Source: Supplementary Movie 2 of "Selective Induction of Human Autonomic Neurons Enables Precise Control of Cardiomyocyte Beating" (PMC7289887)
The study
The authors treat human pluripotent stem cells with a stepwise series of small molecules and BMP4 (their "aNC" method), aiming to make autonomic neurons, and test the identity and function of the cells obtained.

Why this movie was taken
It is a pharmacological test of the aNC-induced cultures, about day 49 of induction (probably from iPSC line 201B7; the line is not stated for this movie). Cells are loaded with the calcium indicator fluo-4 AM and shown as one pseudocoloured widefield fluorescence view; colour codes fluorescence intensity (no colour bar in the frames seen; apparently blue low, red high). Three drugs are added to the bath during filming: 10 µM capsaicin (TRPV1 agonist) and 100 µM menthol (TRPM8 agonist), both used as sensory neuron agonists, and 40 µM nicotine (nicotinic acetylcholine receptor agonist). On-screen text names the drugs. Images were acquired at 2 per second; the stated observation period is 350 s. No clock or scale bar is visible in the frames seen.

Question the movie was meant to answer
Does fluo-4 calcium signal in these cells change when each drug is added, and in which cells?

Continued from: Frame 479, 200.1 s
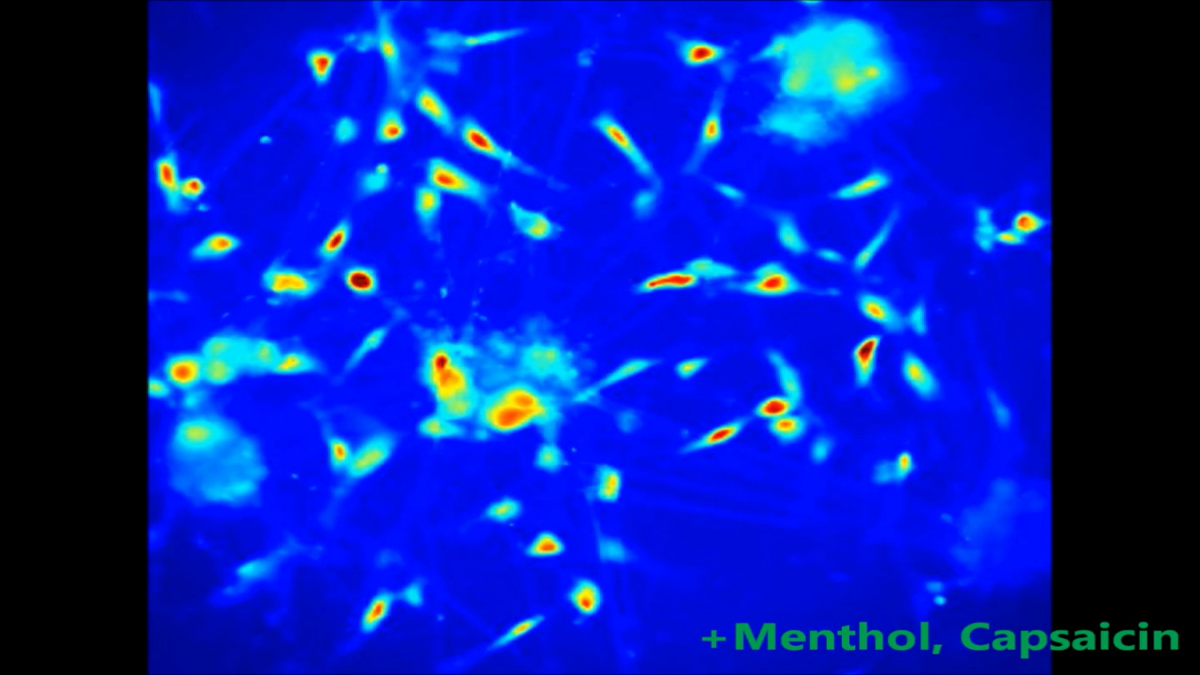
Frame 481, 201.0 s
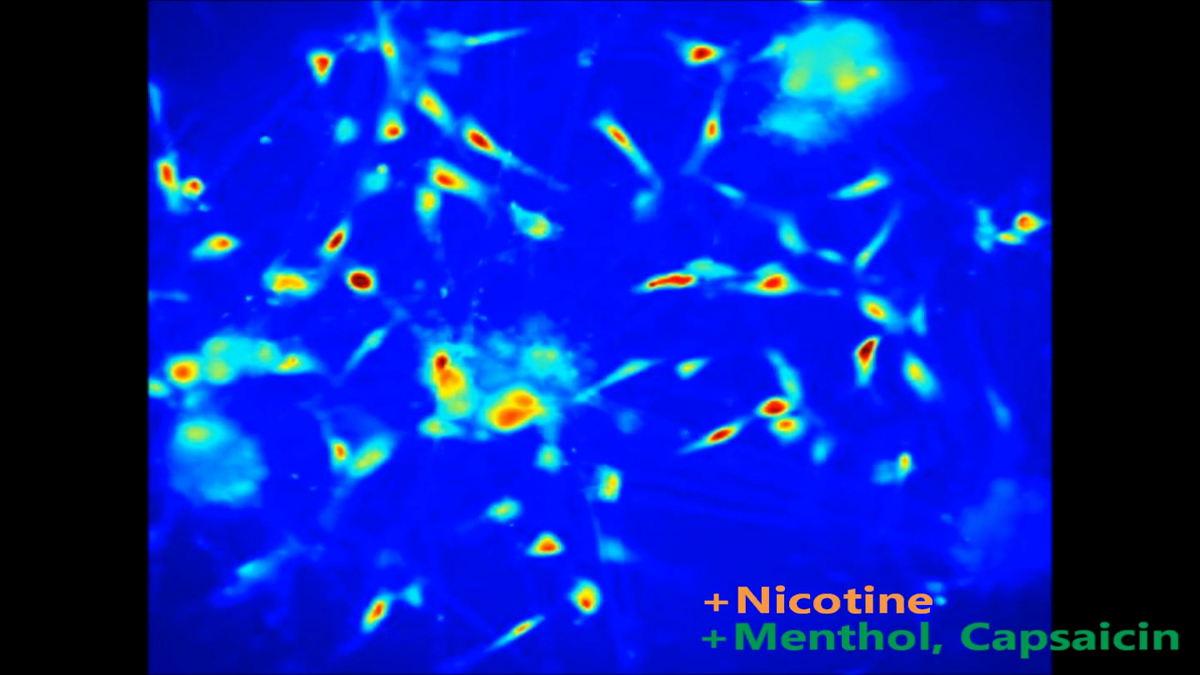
Calcium has not yet responded to nicotine, which is first named at about 200.5 s. Less than a second later, the bright spindle-shaped cells, the dim cells and the large clumps all hold their levels, continuing the quiet stretch just before.

This says little about nicotinic receptors. They open within milliseconds of binding, and voltage-gated calcium channels follow almost at once, but fluo-4 signal takes longer to build and the drug must first mix through the bath. Menthol and capsaicin are still listed, so nicotine was probably added on top without a wash. Menthol's known inhibition of nicotinic receptors could then weaken or hide responses, making a negative result harder to read than a positive one.

If functional receptors are common, many cells should rise within a narrow time window, unlike the staggered spontaneous swings. Receptor desensitisation could then make those rises fade even with nicotine present.

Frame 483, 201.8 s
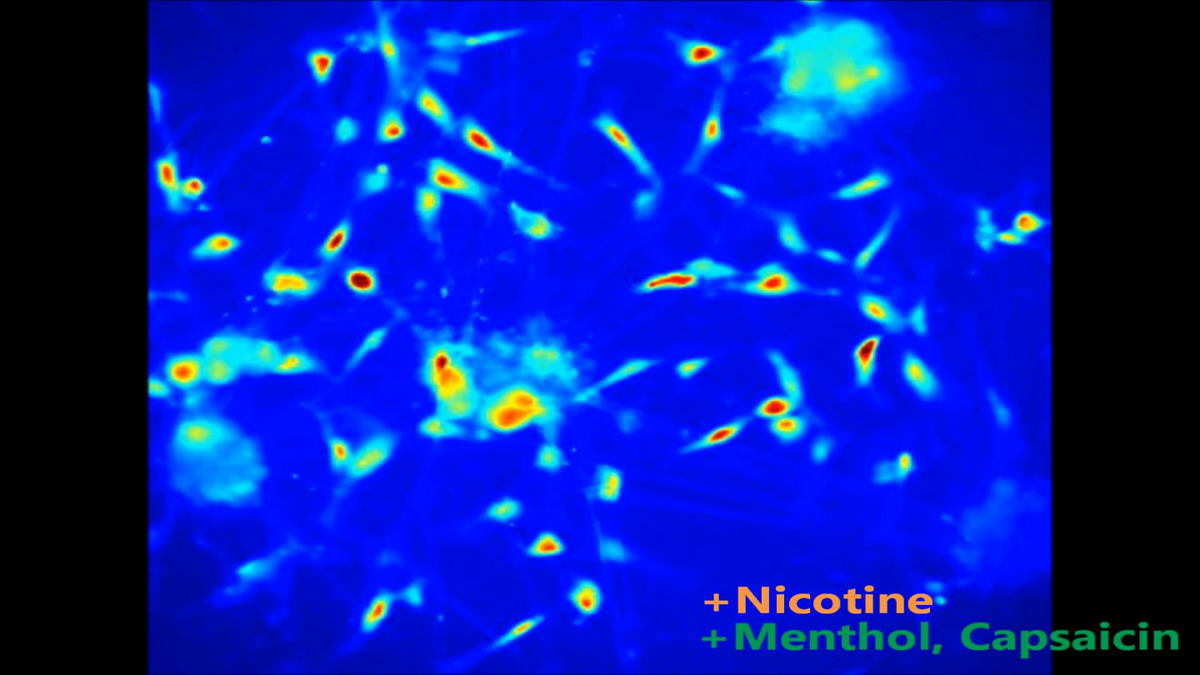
Calcium stays level in the culture through the first 1.3 s or so after nicotine was named, so no nicotinic response is visible yet. The bright spindle-shaped cells keep their plateaus, the dim elongated cells near the centre, which have ample display range left, do not rise, and the clumps are unchanged. Faint processes stand out slightly more as the whole background shifts at once, which is probably video compression rather than calcium entering neurites.

If nicotine had already reached the cells at full dose, functional receptors should have begun depolarising them, and fluo-4 would probably be starting to brighten in some. The continued quiet therefore suggests that the drug is still mixing through the bath or that the label precedes its arrival, but scarce or menthol-inhibited receptors would look the same. The next several seconds will help to separate these possibilities.

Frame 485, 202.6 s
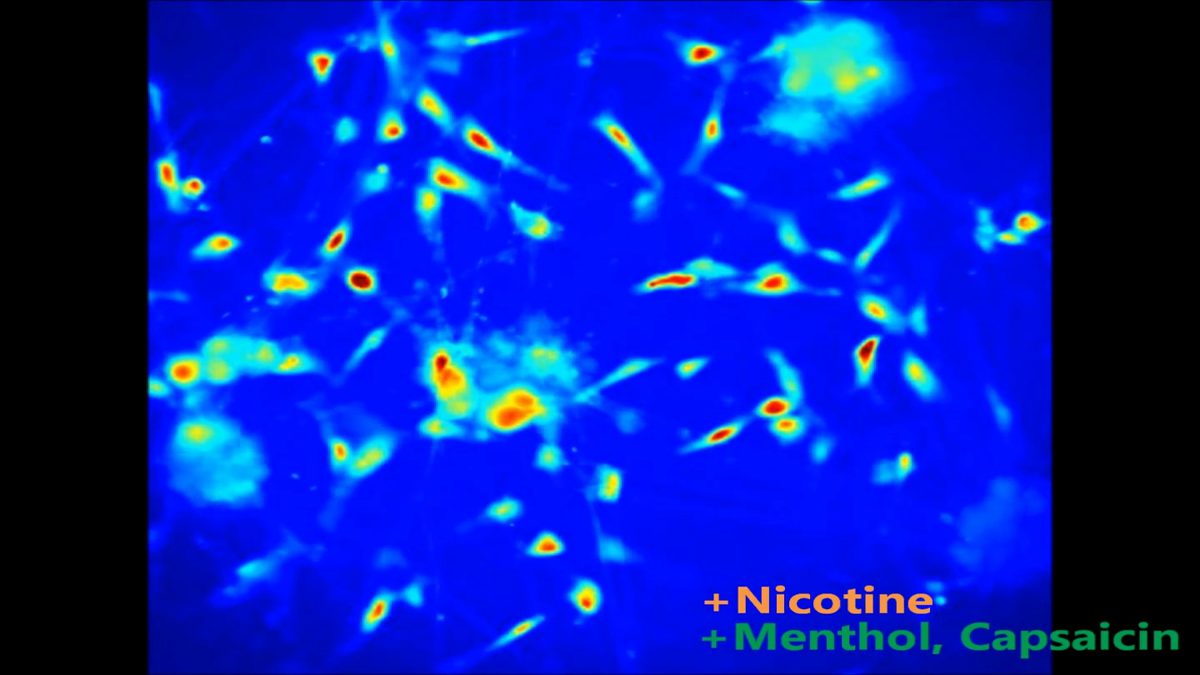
Calcium is perhaps just starting to rise in the two neighbouring clumps at the left edge, about 2 s after nicotine was named. One bright spot in the round clump and parts of the elongated clump above it are slightly brighter than 0.8 s earlier, by more than the rest of the culture. The change is too small and too new to call a response by itself. The paired cells right of the central clump, the spindle cells around them, the dim cells nearby and the central and upper clumps keep their levels. The background also evens out in a single step that erases some faint processes while most cell bodies stay constant, so that part is probably compression and not calcium leaving neurites.

Slow mixing remains the simplest explanation for the quiet elsewhere, because 2 s is short for a drug added to a bath. Few or menthol-inhibited receptors also remain possible, and the brightest cells could hide a small rise near the top of the display scale.

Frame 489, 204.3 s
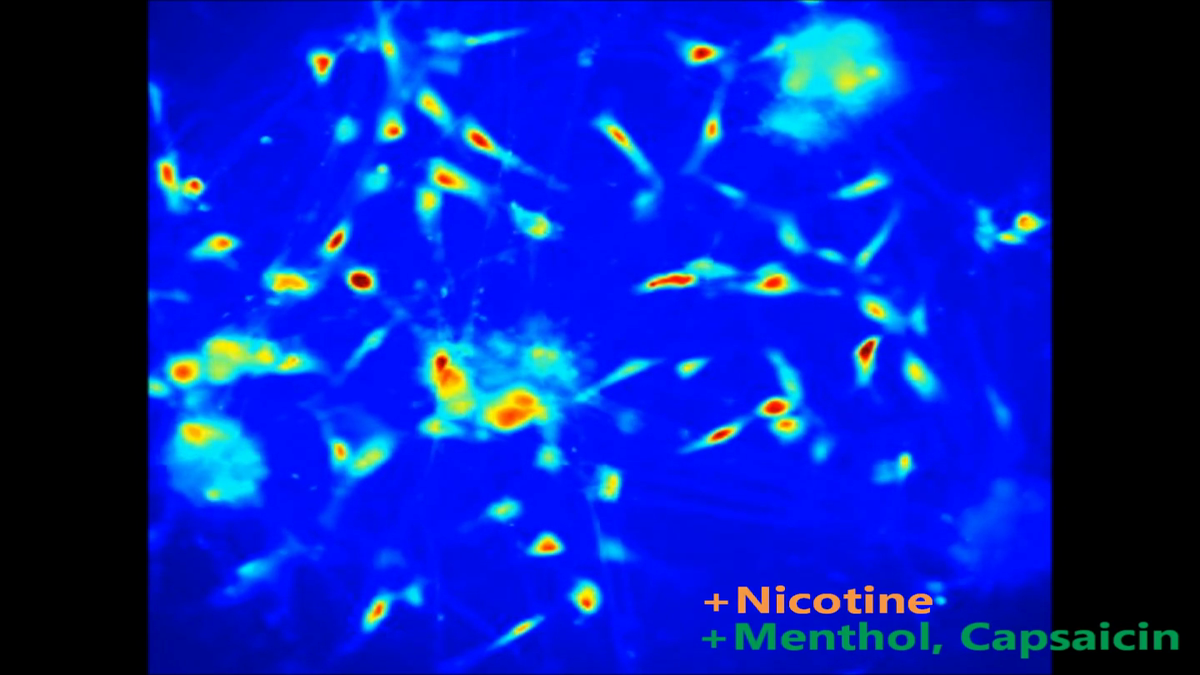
Calcium rises abruptly and together in two neighbouring clumps at the left edge, about 3 s after nicotine was named. Several cell-sized regions of the elongated clump brighten by 203.5 s, as do the upper part of the round clump below it and a small spot at that clump's lower edge. The signal then eases slightly but stays raised. The scattered spindle cells and the central and upper clumps barely change, so brighter illumination is unlikely.

This is the first clustered onset, in clumps that made no comparable jump in the 200 s before nicotine. Most of the rise fits within about a second, much faster than the earlier ramps, and fits neurons firing together as voltage-gated channels admit calcium. Nicotinic receptors opening as the drug arrives is a good candidate, with the front perhaps reaching this side first. A disturbance from the addition, or a spontaneous burst shared through synapses, could look the same; similar rises in other clumps over the next seconds would favour nicotine.

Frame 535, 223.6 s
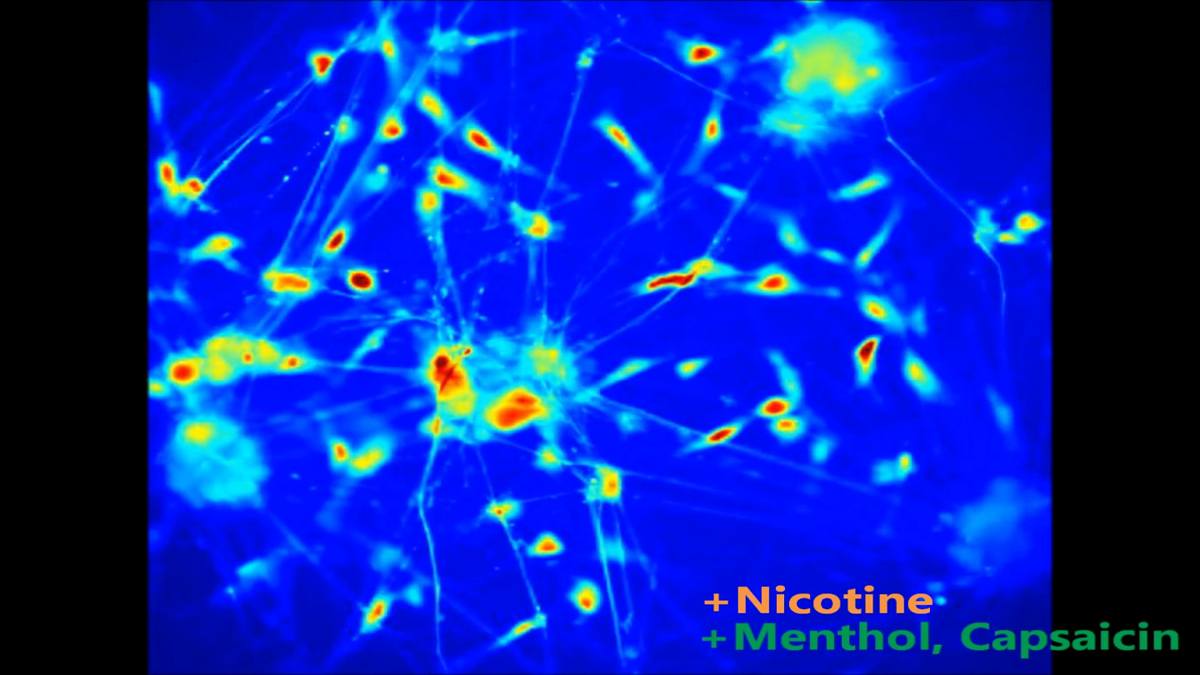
Calcium is now rising throughout a network of long neurites, the strongest sign so far of a nicotine response. Fibres below the central clump emerge faintly by about 214 s. Fibres in the upper left, near the upper clump and near the right edge follow by 217 to 219 s, and all strengthen through 223.6 s. Parts of the central, upper and elongated left clumps brighten late in this interval, while most scattered spindle cells hold steady. Those cells are therefore probably non-neuronal or lack working receptors, and the few that brighten mostly lie where neurites cross.

Nicotinic receptors probably depolarise the neurons as drug builds up, and repeated firing opens voltage-gated calcium channels along the axons. Synaptic recruitment could add to this. A focus shift could also reveal thin fibres, but the unchanged spindle cells argue against it.

The earlier rise in the left clumps decayed by more than half by about 210 s and was still slightly raised when this second rise began, so it was a brief burst. Its timing right after the label, with no such burst in the 200 s before, links it to the addition, but nicotine and a mechanical disturbance cannot be told apart.

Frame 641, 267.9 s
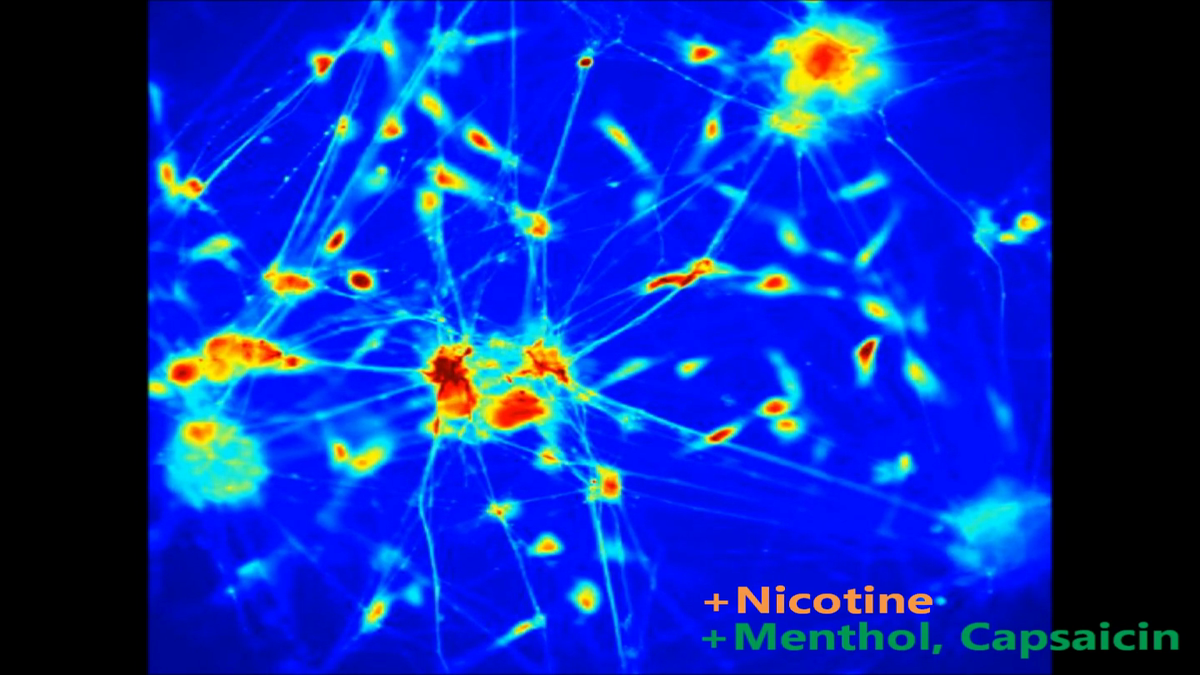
Neurons in the clumps and their connecting neurites show a large, shared calcium rise, which makes a nicotine response much more convincing. The central, upper and elongated left clumps climb steeply, reaching half of their rise at about 225 to 229 s. The clump at the lower right joins the steep phase, along with the fibres linking it to the centre, while the round left clump rises more slowly. A small cell on a fibre near the top also switches from dim to intense by 231 s and stays so, but most spindle cells keep their levels, supporting their probable non-neuronal identity.

The regions already differ in what follows. The lower right clump and the right side of the central clump peak near 245 s and ease by about a tenth to a fifth of their rise. The upper clump's core peaks near 264 s, and the left clumps are still climbing. Nicotinic depolarisation probably drives repeated firing and calcium entry through voltage-gated channels, and receptor desensitisation or falling firing could start the decline. In other work human α3β4 receptors keep a low sustained activation for at least 10 min in agonist [PMC3828267], which could support the long plateau. Any menthol block was evidently incomplete if these receptors are responsible, though no antagonist tests that here.

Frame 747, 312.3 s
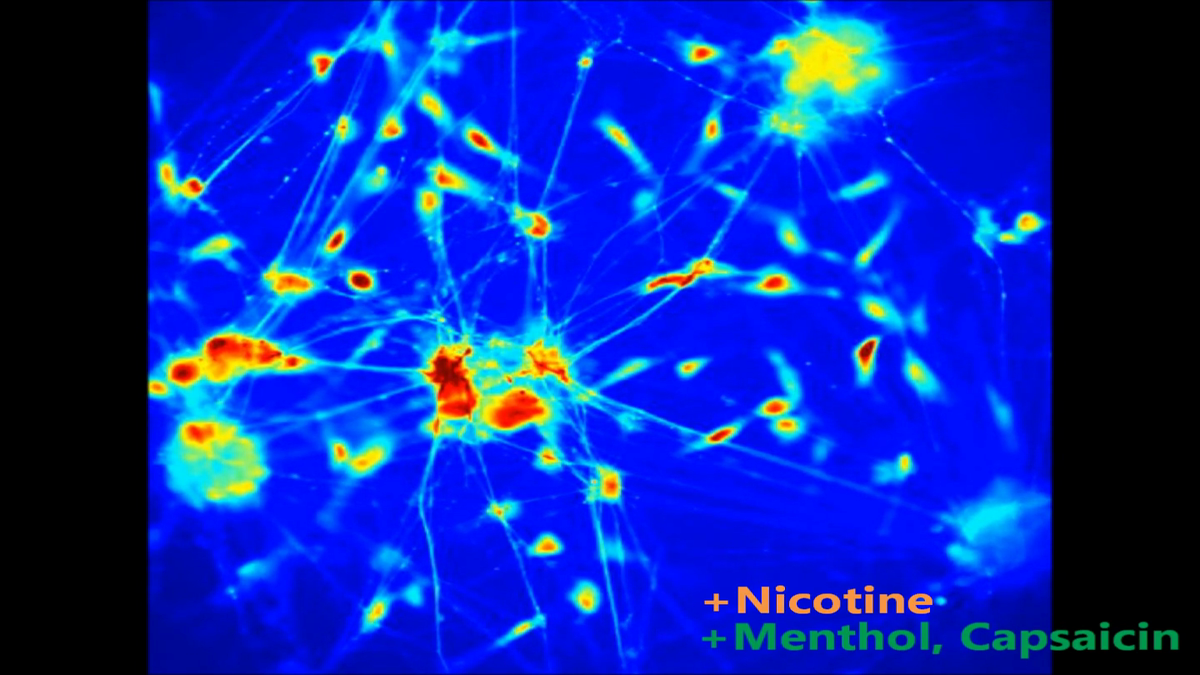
The nicotine-period response is now splitting clearly by clump. Calcium in the upper clump's core falls gradually through the interval and loses about a third of its rise, and the right side of the central clump and the lower right clump keep easing. Over the same period calcium climbs in the elongated left clump and across the round clump below it, then levels off near 310 s. The rest of the central clump holds.

Opposite changes under the same drugs argue against bleaching or a global illumination drift. In the upper clump, receptor desensitisation or depolarisation block of firing probably lets pumps and exchangers overtake entry. Later drug penetration, continued synaptic drive or weaker clearance could sustain the left clumps.

The small cell on the fibre near the top starts to ease from about 275 s and falls faster after about 295 s; its core sat at the display ceiling, so the visible drop at the end looks more sudden than it was. Clearance after firing slows is plausible, but dye leak would look similar. The fibre running from the upper clump to the right edge turns from smooth to beaded from about 280 s, as stretches between bright spots lose signal. The scattered spindle cells barely change, which still fits a non-neuronal identity.

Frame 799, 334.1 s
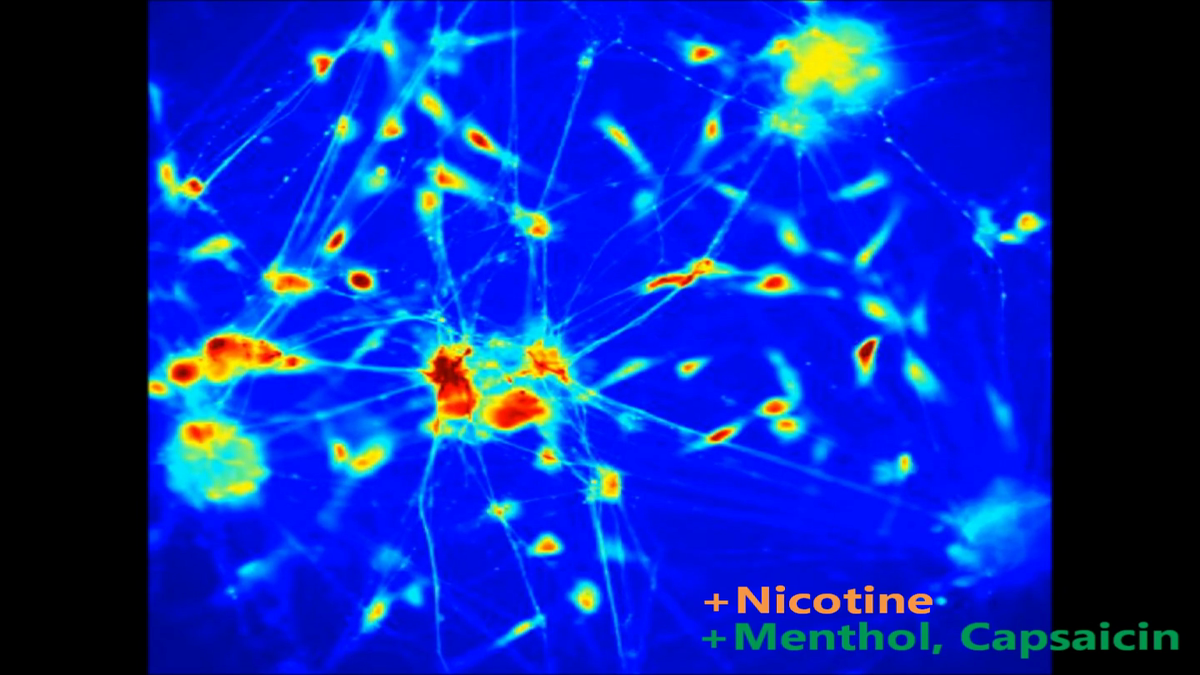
Neurons in the clumps and their neurites keep much of their raised calcium more than 130 s after nicotine was named. The upper clump's decline has largely levelled off above its pre-nicotine signal, and the central clump is almost steady. The left clumps, which had been climbing, now pass their maximum and begin to ease slightly. Entry and clearance are therefore close to balance but tilting toward clearance, perhaps with residual receptor current, continued firing or slowed extrusion holding the level up. Without a washout, the movie cannot show whether the neurons would recover fully.

The small cell on the fibre near the top falls further, to about the level of its fibre, while that fibre stays visible. Its calcium entry has probably stopped, although dye leak remains possible. The fibre from the upper clump to the right edge becomes more clearly beaded, with dim stretches between bright spots, which could be calcium-holding varicosities or early swelling.

Most scattered spindle cells stay level, but their slow swings had already become rare before nicotine, so the drug need not be the reason. Overall, the shared response belongs to clumps and neurites after nicotine, which fits functional nicotinic receptors in neurons; menthol and capsaicin produced no comparable onset.

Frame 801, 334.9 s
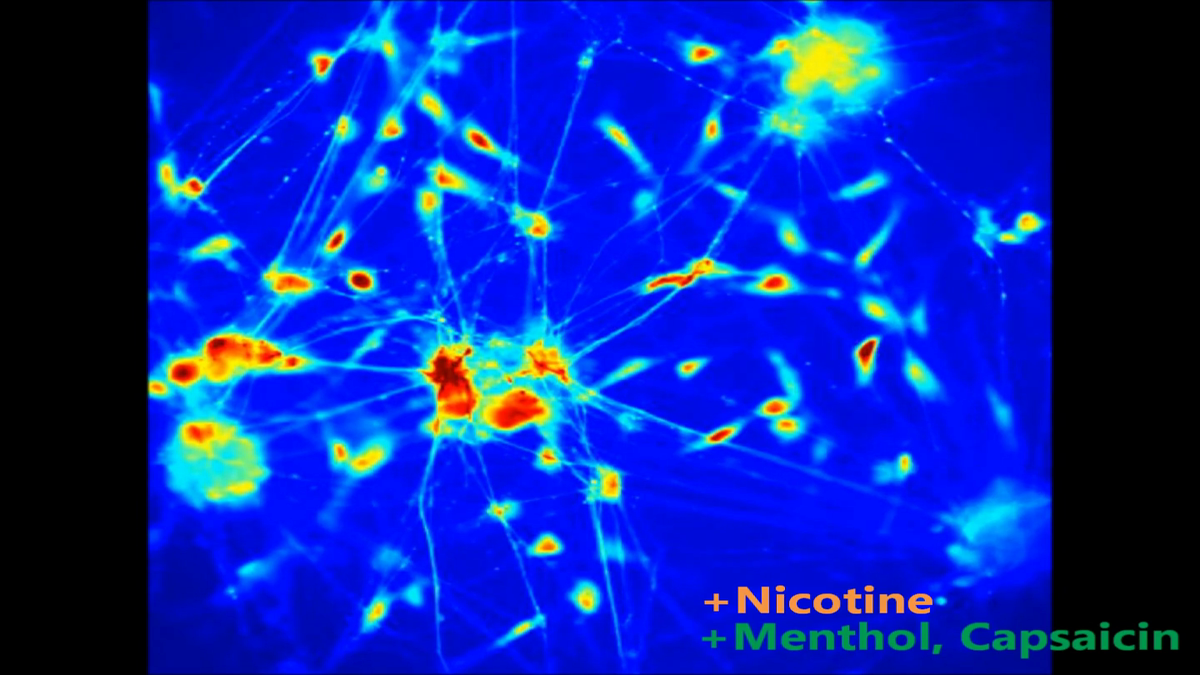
Calcium does not visibly change in the clumps, neurites or scattered spindle cells over this 0.8 s, so the raised state reached after nicotine simply continues. The upper clump, the central clump and the fibres between them keep their levels, and the small cell on the fibre near the top stays dim after its fall. Only the cell-free background shifts slightly, which is probably compression.

Two or so camera samples are too few to show the slow easing seen over tens of seconds. They do show no large synchronous burst of calcium across the clumps at this moment, so the plateau looks like steady entry balanced by extrusion. Firing too fast for two images per second, smoothed further by fluo-4's slow decay in cell bodies, could look equally flat, so the movie cannot tell ongoing spiking from a sustained depolarisation.

